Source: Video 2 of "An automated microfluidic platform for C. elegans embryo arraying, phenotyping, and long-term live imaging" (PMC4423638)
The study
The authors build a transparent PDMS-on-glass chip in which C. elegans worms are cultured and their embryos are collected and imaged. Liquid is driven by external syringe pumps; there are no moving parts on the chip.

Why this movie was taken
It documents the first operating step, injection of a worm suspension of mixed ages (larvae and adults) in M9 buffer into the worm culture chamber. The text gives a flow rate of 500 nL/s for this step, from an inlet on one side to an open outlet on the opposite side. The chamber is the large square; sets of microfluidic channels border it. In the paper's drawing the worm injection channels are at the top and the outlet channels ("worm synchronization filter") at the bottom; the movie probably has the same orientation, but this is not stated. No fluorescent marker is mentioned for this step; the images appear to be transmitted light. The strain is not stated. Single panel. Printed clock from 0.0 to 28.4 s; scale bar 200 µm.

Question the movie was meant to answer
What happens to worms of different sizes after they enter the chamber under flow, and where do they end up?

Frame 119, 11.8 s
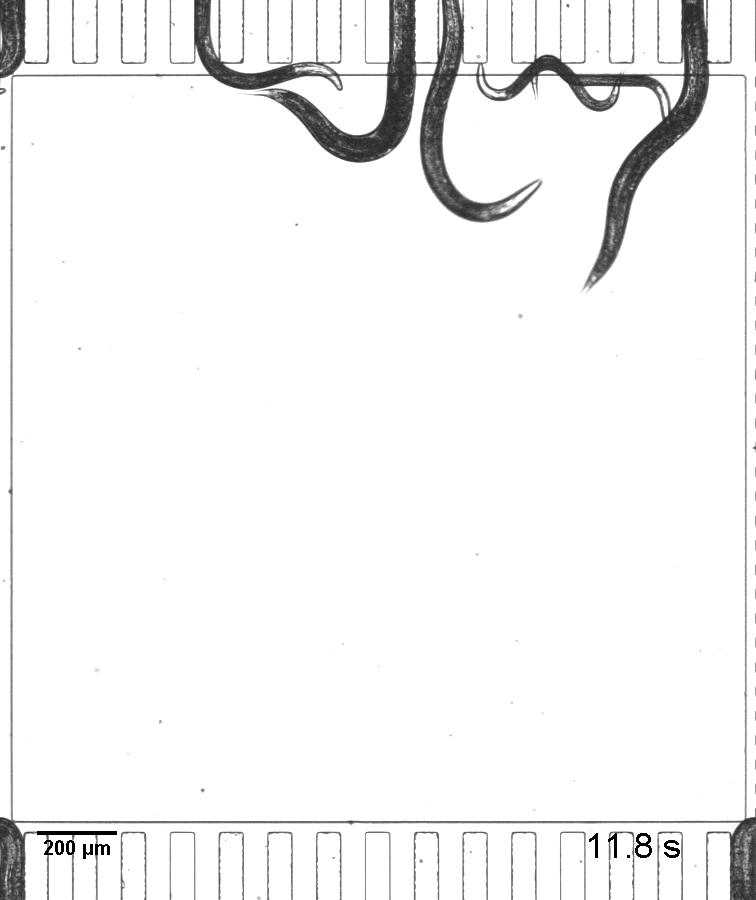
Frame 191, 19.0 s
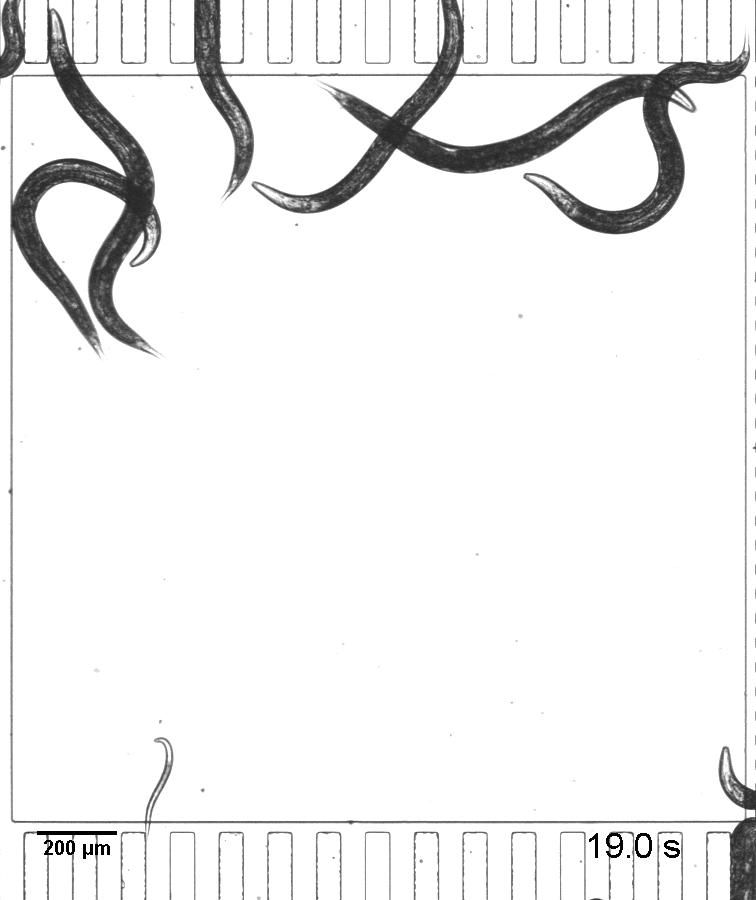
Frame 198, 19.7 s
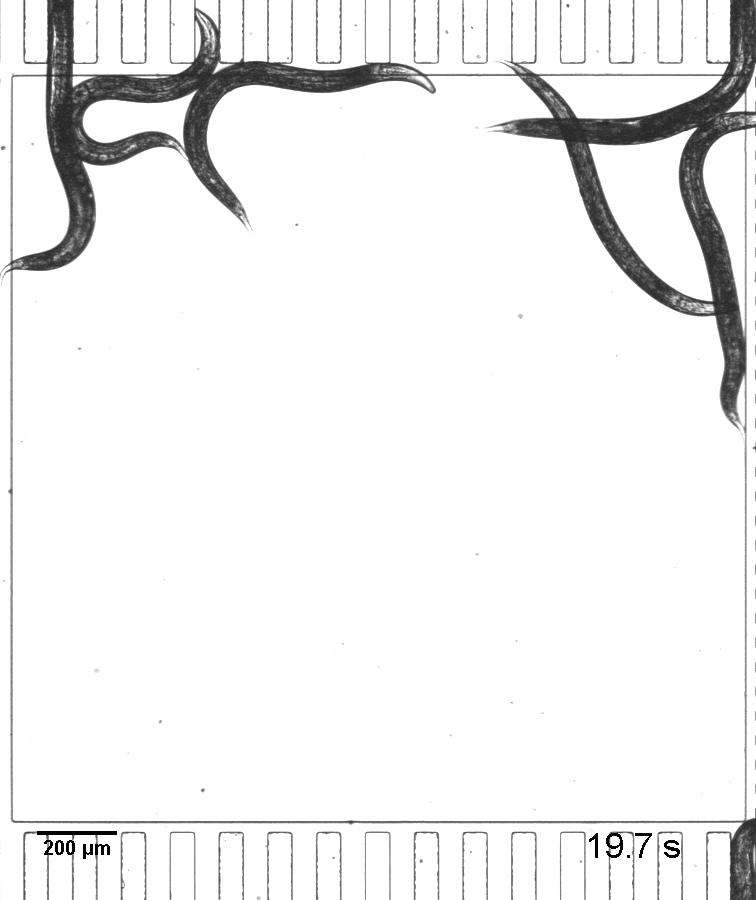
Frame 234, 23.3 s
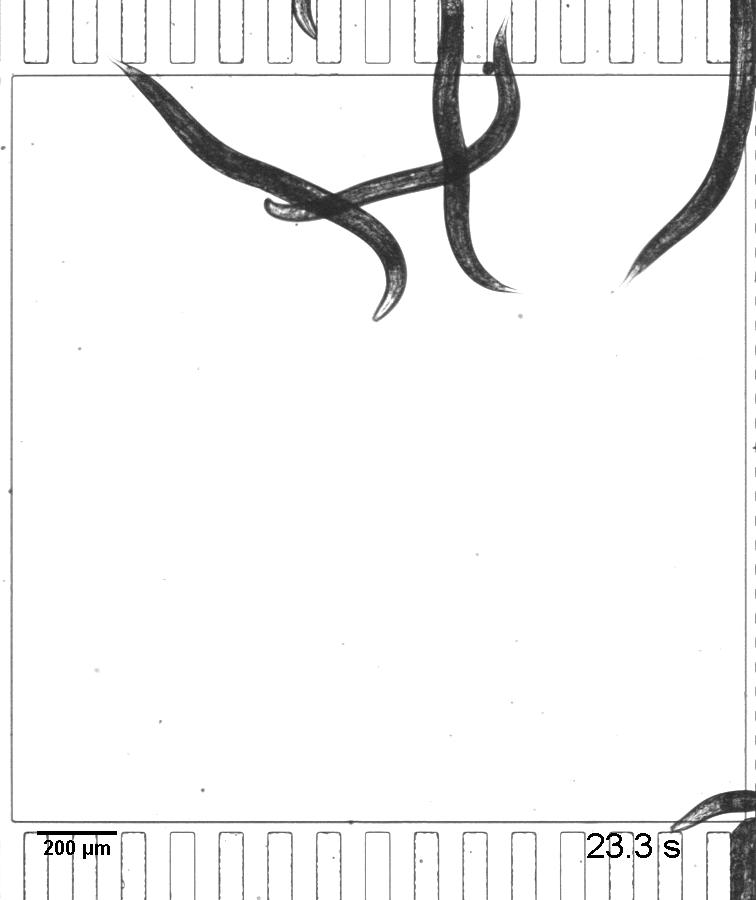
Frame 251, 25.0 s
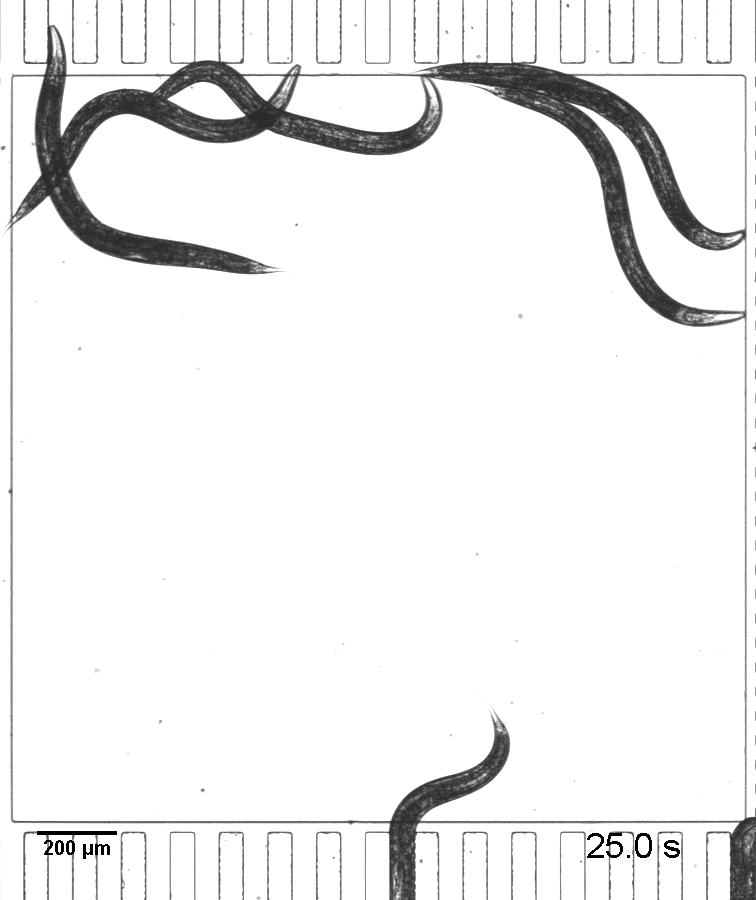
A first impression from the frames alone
Adult retention changes from leaky to apparently complete during the run, although the gaps stay the same. Seen: thick adults vanish through the far row at 9.7-10.3 s, at 15.2-16.2 s and, last, by 20.8 s. From then to 28.4 s no adult is clearly lost: five become seven. An L1 crossing at 20.3 s and a newcomer moving about 0.6 mm in 0.1 s at 25.3 s suggest that strong flow continued for part of this period. Inference: the crowd itself may improve retention, because bodies plug some gaps, redirect flow and keep neighbours from straightening to enter. Alternatives are a gradual loss of flow, thicker or gravid late arrivals, or chance with few animals. If crowding is the cause, the filter's cutoff depends on how many worms are loaded.

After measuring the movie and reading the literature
Worm sieve leaks early, then seems to hold
In a worm-sorting chip about six adult worms slipped out through the outlet gaps before 21 seconds and none was clearly lost afterwards, but losses were as common when the row was crowded and one adult came back in from the outlet side, so the movie does not show that crowding seals the sieve.

The test that the claim needs, size-matched adults at different crowd sizes under constant measured flow, cannot be run on one movie. The nearest comparison that can be made goes against crowding.

Seen: mixed-age worms are carried from the bottom row to the top (outlet) row. I read about six adult exits by eye, at roughly 10.2, 13.1, 16.1, 19.4, 20.4 and 20.8 s, and none clearly later. Seven adults are present at the end. So the first reader's time pattern is largely there.

Three details change its meaning. First, four adults, not five, remain after 20.8 s. The fifth enters from an outlet channel, tail first, at 23.7-24.2 s: four other adults are separately visible beforehand, five afterwards, area in the chamber rises by about one adult, and nothing enters from the inlet. This is one event. The view covers only a short part of the 800 µm outlet channels, so 'vanished' does not always mean lost. Whether this worm was one of those that left, and whether it swam against flow, is untested. Second, transit was fast at 21.3-21.5 and 25.1 s but nearly stopped after about 27 s, so the dispersed final group was no longer being tested. Third, adults six and seven arrived late.

Crowding: three exits occurred in 21.3 adult-seconds at mean occupancy 4.7, then none in 27.0 adult-seconds at 4.5. Four of six exits came at 4.8-5.6 adult equivalents. One thick adult stayed at the row with only one or two others at 13-16 s. In Video 3 a tangled crowd was emptied, though at higher flow.

Against my own reading: the final quiet gap has a chance of 0.057 if chosen in advance (0.39 for any such gap), early exits also happened at low occupancy, flow loss does not cover 21-25 s, and adult widths before and after overlap (24-28.4 px late, about 26 px among leavers). I therefore cannot name a single cause; chance plus body size is the most economical account.

The paper attributes retention to size, swimming and flow rate; Figs 1, 2 and SI1 add geometry and show a worm lying in an outlet channel. The nearest opened paper, PMC9910635, already shows that worm sieving is probabilistic in body size. What remains new is one adult coming back in from an outlet channel, which is a minor point.

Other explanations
Probabilities are for each as sufficient or contributing and overlap.
Crowding improves retention (the proposal), about 7%. For: 0 exits in 27 adult-s with about 4-6 adults. Against: 3 exits in 21.3 adult-s at equal mean occupancy; occupancy before exits slightly above the time-mean; a thick adult held with one or two others; a crowd emptied in Video 3 at higher flow.
Chance, about 40%. For: any-gap p 0.39. Against: final-gap p 0.057.
Larger or survivor-selected late animals, about 45% as a contributor. For: the 28 px adult persists. Against: 24-28.4 px overlaps the 26 px leavers; leavers with a complete profile are too few to test.
Loss of flow, about 10% for 21-25 s. Against: fast transits then. It does apply after about 27 s.
Returns from out-of-view channels: 1 event seen. It changes net counts but does not explain the quiet period.

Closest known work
Nearest, opened: PMC9910635 (cell strainers for C. elegans). Same: passage is a probability that depends on body size, worms wider than the mesh can pass, narrower ones can be retained, worms are caught in the mesh while swimming. Differs: bulk mesh, no single-worm time course, no crowding test in the passages read. What is left as new here: one adult re-entering from an outlet channel.
PMC4423638 (source, opened): same chip; size, swimming and flow given as the reasons for retention.
PMC4746889 (opened; later chip, 14 µm high channels): pressure pulses widen PDMS channels and let worms through.
PMC10243201 (opened; sorting review): clogging of passive filters by eggs, debris, bacteria; no crowd-improved retention in the passages read.
PMC4873827 (not opened, abstract only): particles trapped between larger ones in a sieve.
No hit in four searches reports worms improving their own retention.

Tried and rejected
Automatic counting by skeleton endpoints failed in tangles; I used dark area as adult equivalents (which also includes larvae and cuts off bodies inside channels) plus manual reading. Exit times are manual, uncertain by about 0.3 s, and an exit hidden in a tangle could be missed. I checked whether the returning tip could be the end of one of the four known adults looping between channels: in frames 238-239 the four are separately visible, so this is unlikely. Lengths stay in pixels because the printed bar (about 66 px for 200 µm) and the 60 µm channel of Fig. SI1 (about 24 px) disagree by about 20%. Only the last 11 frames repeat. The printed 0.1 s interval was not independently verified.

